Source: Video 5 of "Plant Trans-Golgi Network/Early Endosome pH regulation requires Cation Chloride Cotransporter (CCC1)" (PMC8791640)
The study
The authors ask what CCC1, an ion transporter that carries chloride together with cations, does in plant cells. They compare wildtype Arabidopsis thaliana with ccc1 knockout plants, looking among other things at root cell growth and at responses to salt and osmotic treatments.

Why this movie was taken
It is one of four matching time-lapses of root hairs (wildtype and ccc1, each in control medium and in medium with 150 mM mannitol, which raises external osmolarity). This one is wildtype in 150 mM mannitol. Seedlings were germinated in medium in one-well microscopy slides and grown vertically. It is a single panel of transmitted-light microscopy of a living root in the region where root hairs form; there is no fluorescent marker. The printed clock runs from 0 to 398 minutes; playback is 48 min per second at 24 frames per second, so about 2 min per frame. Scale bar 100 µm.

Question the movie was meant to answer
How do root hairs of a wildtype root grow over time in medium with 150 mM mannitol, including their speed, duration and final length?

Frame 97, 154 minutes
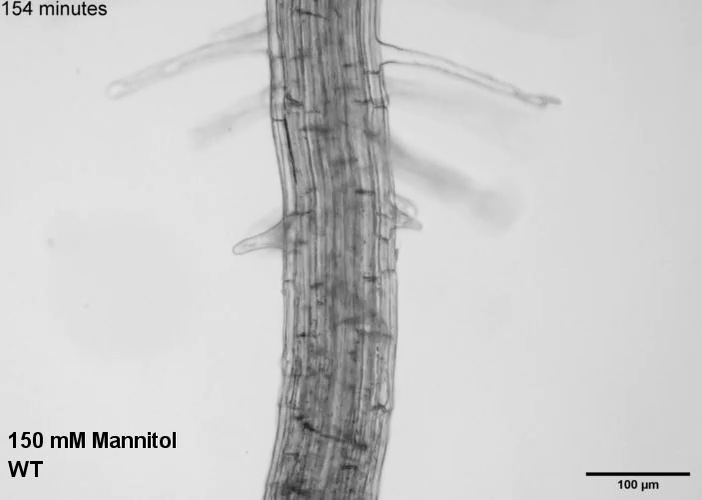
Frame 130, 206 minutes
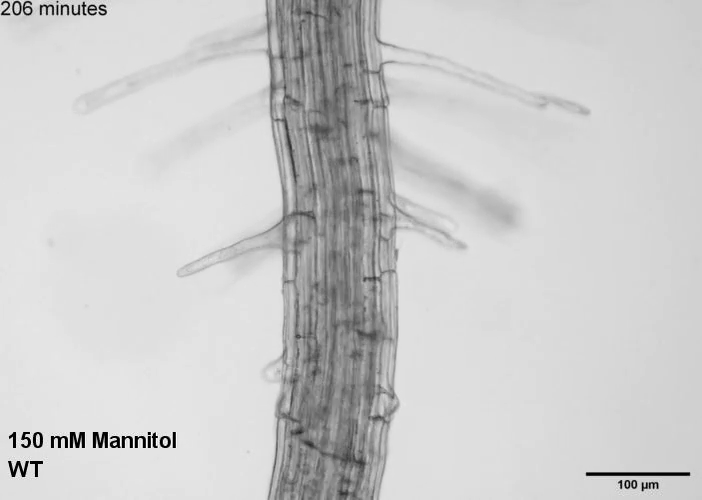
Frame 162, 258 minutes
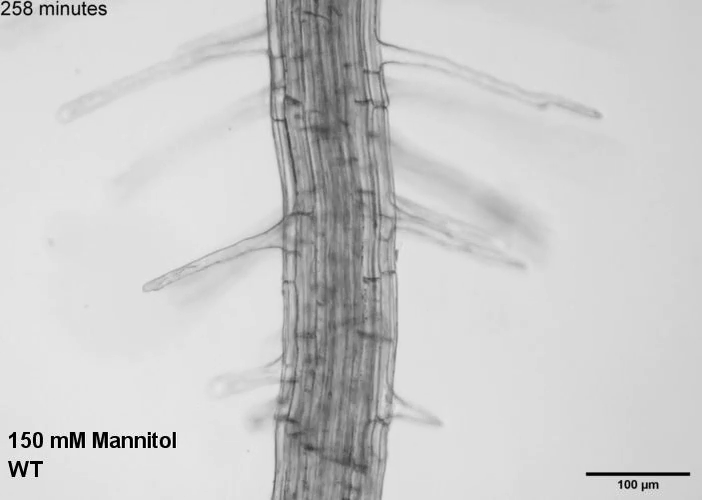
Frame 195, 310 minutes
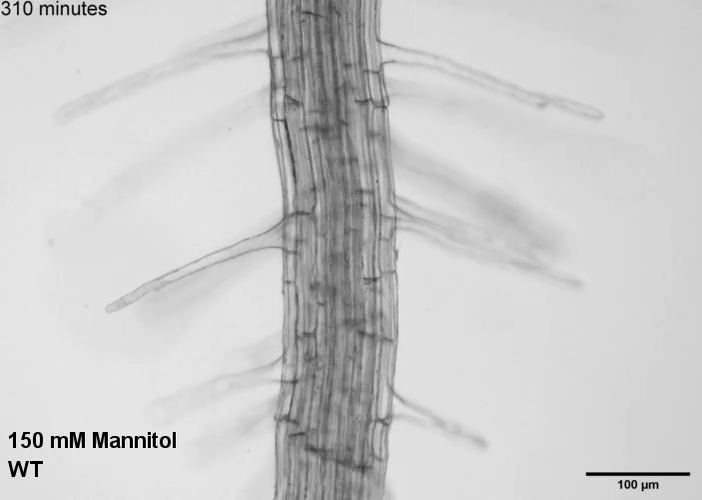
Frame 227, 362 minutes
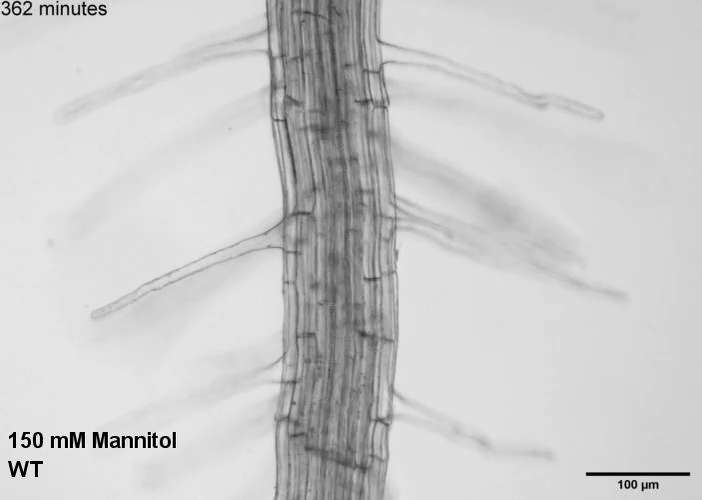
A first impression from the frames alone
A second hair swells at its tip while stalled, then restarts off-centre. Seen: near 138 µm the in-focus tip stops at about 228 minutes, rounds up and broadens over about 20 minutes. A new tip emerges from one side by about 250 minutes and reaches about 0.9 µm/min. Inference: swelling during the stall means the dome wall was still yielding, so turgor was present and the loss was of spatial focus. That points to depolarisation rather than osmotic failure. If solute uptake continued while secretion spread out, a wider dome would result. This differs from the leading hair, whose apex mainly blunted.

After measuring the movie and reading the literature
Stalled root hairs widen, then regrow off-centre
On one wildtype root in mannitol, two of five tracked root hairs almost stopped growing, became blunt and wider at the tip for about 20 to 35 minutes, then sent out a narrower tip from one side; a third hair paused twice, and the cause is untested.

What causes the stall could not be tested: the movie has no marker for polarity, secretion, calcium or pressure, and no depth information.

What is seen is clear in two hairs of five tracked. The named hair grows at 1.19 µm/min, almost stops at 228 minutes, creeps at 0.12 µm/min, and restarts at 0.96 µm/min. During the stall its tapered tip fills out from 7.15 to 9.19 µm at a fixed point; a second method on a straight axis agrees in direction, 10.3 to 12.5 µm outline width 7 µm behind the tip. A new dome leaves a shoulder on one side, and the new tube is about 20% narrower.

"Swells" overstates this hair. The bulge exceeds the adjoining shaft by less than a pixel and only matches the older shaft. The tip had already narrowed before stalling, and three width positions show no clear rise.

The leading hair is the stronger example, contrary to the first reader. Its tip hardly moves from 112 to 136 minutes, its outline widens from about 8 to 13 µm, and the new tip is displaced by about 4 µm. It is slightly defocused. A third hair stalls twice but is too blurred for width; a fourth slows mildly; the fifth does not stall. Stalls start at different times, so the trigger appears to act on single hairs.

None of the 15 hairs in the other three movies shows the full event in readable traces. One short ccc1 hair in control medium slows, rounds and continues with a one-sided shoulder, and one late slow step in a wildtype control hair is unresolved. With one root per condition, neither mannitol nor genotype can be credited.

Retained pressure is a fair inference because the tips widen without retracting. Loss of polarity is not established. An encounter with the medium is equally likely: plants grew in a slide chamber, probably in gel, and a blocked but yielding dome would widen and then pass to one side. My earlier evidence that the tip veered before stalling is weaker on a straight axis.

The paper reports mean curves, and bulges only in rare ccc1 hairs. The nearest opened sequence is drug-treated pollen; obstacle experiments on root hairs are the nearest mechanical work. What remains new is a time course in two hairs of one root.

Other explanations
1) Mechanical encounter with medium or glass, 43%. For: slide chamber with 2 ml media; the general plant medium has 0.6% phytagel, and gelling here is my inference. Abrupt onset; a yielding dome blocked in front would widen without losing polarity; restart goes round one side; root hairs slow and buckle against obstacles. Against: no obstacle seen and no obvious sideways shift of the shaft, but contact was not tested and a transparent gel inhomogeneity would be invisible.
2) Turgor or osmotic failure, 6%. Widening without retraction speaks against it; turgor not measured.
3) Focus or projection artefact, 3%. Both walls of the named hair stay sharp and shoulders persist to 398 min; the leading hair is less sharp.
4) Ordinary cessation, 2%. The named hair's final stop is gradual, without widening (6.1 µm at 7 µm). Its dome reads mostly 26-34, rising to 38 at the end, far below 57.
5) Global disturbance, 3%. Stalls are not simultaneous.

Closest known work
PMC5627395 (passages opened) is nearest in sequence: spermine-treated pear pollen tubes arrest, swell at the apex and regrow more slowly from a refocused patch. Differs: pollen, drug, final tube 30-40% wider; here narrower.
PMC12886323 (passages opened): Arabidopsis root hairs against a cantilever, modelled with a yielding dome; growth reduction and buckling. No swelling with off-centre restart in passages read.
PMC5431147 (passages opened): root hairs enter narrow gaps; some stop while streaming continues.
PMC9363702 (passages opened): pH oscillations; raised pH rapidly inhibits growth.
PMC2031828, PMC3871054 (abstracts only): polarity defects, wavy hairs or two tips.
From memory, not opened: Nod-factor deformation of legume hairs (swelling, then a new tip); search a check did not retrieve it.
Left as new: only the time course in two untreated-by-drug wildtype hairs of one root, with a narrower regrown tube in the named hair.

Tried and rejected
Reader's contrast with the leading hair: rejected, since it widens more and restarts further off-centre. My earlier claim of no repeat elsewhere: narrowed after a mild case in a ccc1 control hair. My claim that the tip veers before stalling and restarts on the other side: weakened, because the first axis was bent at that point; on a straight axis the midline moves from 0.4 to about -1.1 µm before the stall, to +0.2 at restart, then back to the first side. Splices and drift: excluded. First fixed-window widths and first kymographs of four main-movie hairs were faulty and redone. The automatic stall score recovers the three visible stalling hairs, but also gives high values from edge noise in the first 25 min (three hairs), a background blob on one main-movie hair, and slow, defocused late growth in one WT control hair (20 min at 202 min, score 3.75, not inspected further).

